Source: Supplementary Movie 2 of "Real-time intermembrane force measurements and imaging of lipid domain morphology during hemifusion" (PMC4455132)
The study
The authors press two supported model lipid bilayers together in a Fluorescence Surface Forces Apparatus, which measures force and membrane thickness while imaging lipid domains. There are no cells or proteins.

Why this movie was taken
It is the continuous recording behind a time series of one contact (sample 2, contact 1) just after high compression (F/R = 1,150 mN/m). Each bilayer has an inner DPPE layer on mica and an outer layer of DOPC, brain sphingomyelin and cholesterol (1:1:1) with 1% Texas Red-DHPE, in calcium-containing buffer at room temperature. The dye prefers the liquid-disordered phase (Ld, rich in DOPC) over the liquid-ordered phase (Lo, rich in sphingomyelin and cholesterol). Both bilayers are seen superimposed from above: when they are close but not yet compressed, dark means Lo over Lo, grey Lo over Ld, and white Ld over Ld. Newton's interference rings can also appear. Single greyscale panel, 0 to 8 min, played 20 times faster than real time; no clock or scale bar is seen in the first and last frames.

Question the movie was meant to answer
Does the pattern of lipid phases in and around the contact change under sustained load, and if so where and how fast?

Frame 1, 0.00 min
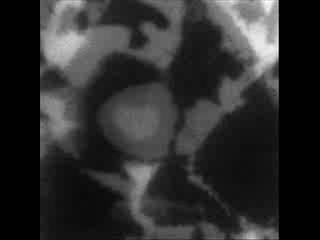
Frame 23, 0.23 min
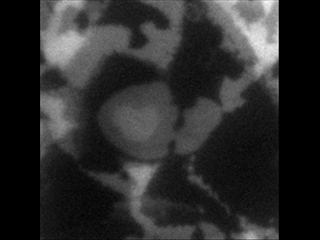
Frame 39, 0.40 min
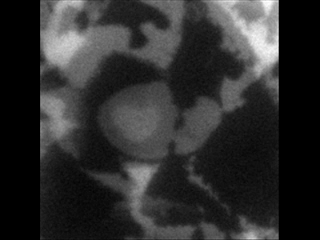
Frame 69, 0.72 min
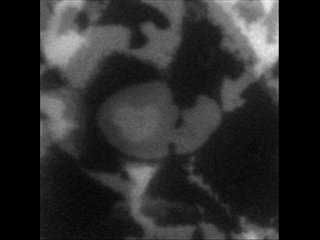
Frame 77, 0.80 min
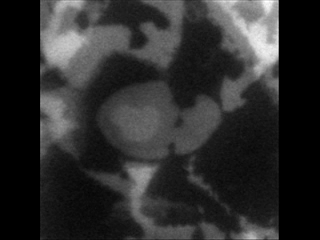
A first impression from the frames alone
Lo is steadily removed from the contact region: an Ld cluster joins the patch and every Lo intrusion disappears. Seen: the patch and lobe bridge within seconds. One Lo island is enclosed at about 0.9-1.0 min and is gone by 1.8 min. The lower notch fills by 3.0 min, and the last slit closes at about 5.8-5.95 min, its island fading by about 6.9 min. No new Lo area appears inside. All changes inside the region go in one direction, from Lo to Ld-containing membrane. Established: Ld is softer and more loosely packed, so it should lower the cost of thinning and hemifusion. Inference: load may favour Ld accumulation and Lo depletion in the contact, which could then ease hemifusion. Line tension alone could also remove small intrusions, so load dependence is not shown here.

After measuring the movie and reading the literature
Ordered lipid patches vanish from one squeezed contact
In one spot where two model membranes were held together under steady pressure, all three dark intrusions of stiff, cholesterol-rich lipid shrank away within about seven minutes while most patches outside hardly changed, as the original paper already reported and measured.

The test that would settle the reader's interpretation cannot be run: there is no unloaded contact at the same spacing and no movie at a second constant load. What can be tested is whether Lo loss happens, and whether it is confined to the contact.

It happens. In contact 1, 3 of 3 dark intrusions disappear. The patch and lobe join within seconds, a mid island is gone by 1.2-1.6 min, the lower notch by about 3 min, and the upper slit closes near 5.9 min with its island fading by about 6.9 min. The bright region grows from 6,234 to 7,612 px and its solidity rises from 0.77 to 0.98. The intrusions lose 111-126 px/min, roughly 82-100 um2/min on a scale read from Figure 5. Drift is 0.05 px or less.

It is largely confined to the contact. At 5-15 px outside, only 17 of 3,117 dark pixels turned bright, and 381 pixels within 15 px outside turned dark. That fits partial export of Lo to a rim. Outside areas mostly changed by 1-6%. Exceptions are reported: the arrow beside the contact lost 12%, a noisy thread gained 12%, and one dark island at the frame edge varied and ended 28% smaller. Outside perimeters mostly did not fall clearly, and the contact stayed elliptical, so line tension acting everywhere is disfavoured but not excluded.

It does not generalise cleanly. In contact 2, 1 of 3 dark features vanishes and 2 persist. Those two may be hemifused membrane rather than Lo.

Cause and consequence remain inferred. The movie is at constant load throughout. Contact itself, through adhesion or lipid mobility, could act without load size mattering. The centre darkens steadily and falls below lobe brightness at 3.0 min, before the upper bay closes, so hemifusion does not wait for complete Lo removal.

All of this is in the source paper in substance. The abstract names Ld migration and Lo depletion, Figure 5 puts arrows on these intrusions, the text gives about 100 um2/min and proposes that Ld lowers the hemifusion barrier, and Supplementary Fig. 6a plots Lo area. One caution: that plot is almost straight while load rises from 0 to 23 mN and slower at maximum load, so it does not by itself show a rate proportional to load. The finding is real in one contact, only partly repeated in another, and already published.

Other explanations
1. Contact or adhesion itself (hydration change, mobility), not load size: about 22%. For: equally confined; Supplementary Fig. 6a is nearly straight while load rises 0 to 23 mN, then slower at the highest constant load. Against: the paper reports faster rearrangement and fusion at high than low compression.
2. Line tension alone, acting everywhere: about 12%. For: bays and islands close; the arrow beside the contact also lost 10% of its perimeter. Against: outside perimeters otherwise do not fall clearly (top notch 164 to 166, triangle 270 to 313, thread 185 to 207, dark left 182 to 177, right edge 160 to 152); the contact does not round up (AR about 1.6); Supplementary Fig. 7 describes boundary roughening after separation and 12 h. Not excluded: contact may only make lipids mobile, with line tension doing the rest.
3. Optical, drift or codec artefact: about 3%. Against: drift 0.05 px or less, three thresholds agree, sharp pinch-off and islands.
Remainder (about 3%): other causes.

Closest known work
Nearest: PMC4455132 (source paper, opened). Same contact, same three intrusions, similar rate, same proposed role. Nothing in the finding is left as new; my only additions are the outside controls and the order of events.
PMC4853434 (opened, passages): line tension at Lo/Ld boundaries drives HIV fusion-peptide fusion. Shares phases and fusion; differs in needing a peptide and having no pressed contact.
PMC13629676 (opened, passages): Lo domains shrink and vanish in supported bilayers when DOPC liposomes are added. Same look; different cause (composition), no load.
PMC3588073 (seen in search only, not opened): theory of domain coupling between stacked bilayers.

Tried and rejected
Drift, bleaching, repeated frames and the flash as causes: rejected. Global line tension, tested on outside areas and perimeters and contact aspect ratio: disfavoured, with the arrow and left dark island going the other way. Movie 3 as a clean counterexample: its bar reads 32-43 grey levels, mostly between outside Lo (17-25) and Ld, and the left slit widens early (36 to 430 px) as membrane around it brightens, so phase identity is uncertain. Movie 1 has no domain image. Perimeter in the contact window (504 to 378) includes some outside membrane and is not used as evidence. Searches showed no other pressed-contact Lo depletion study among openly licensed papers.

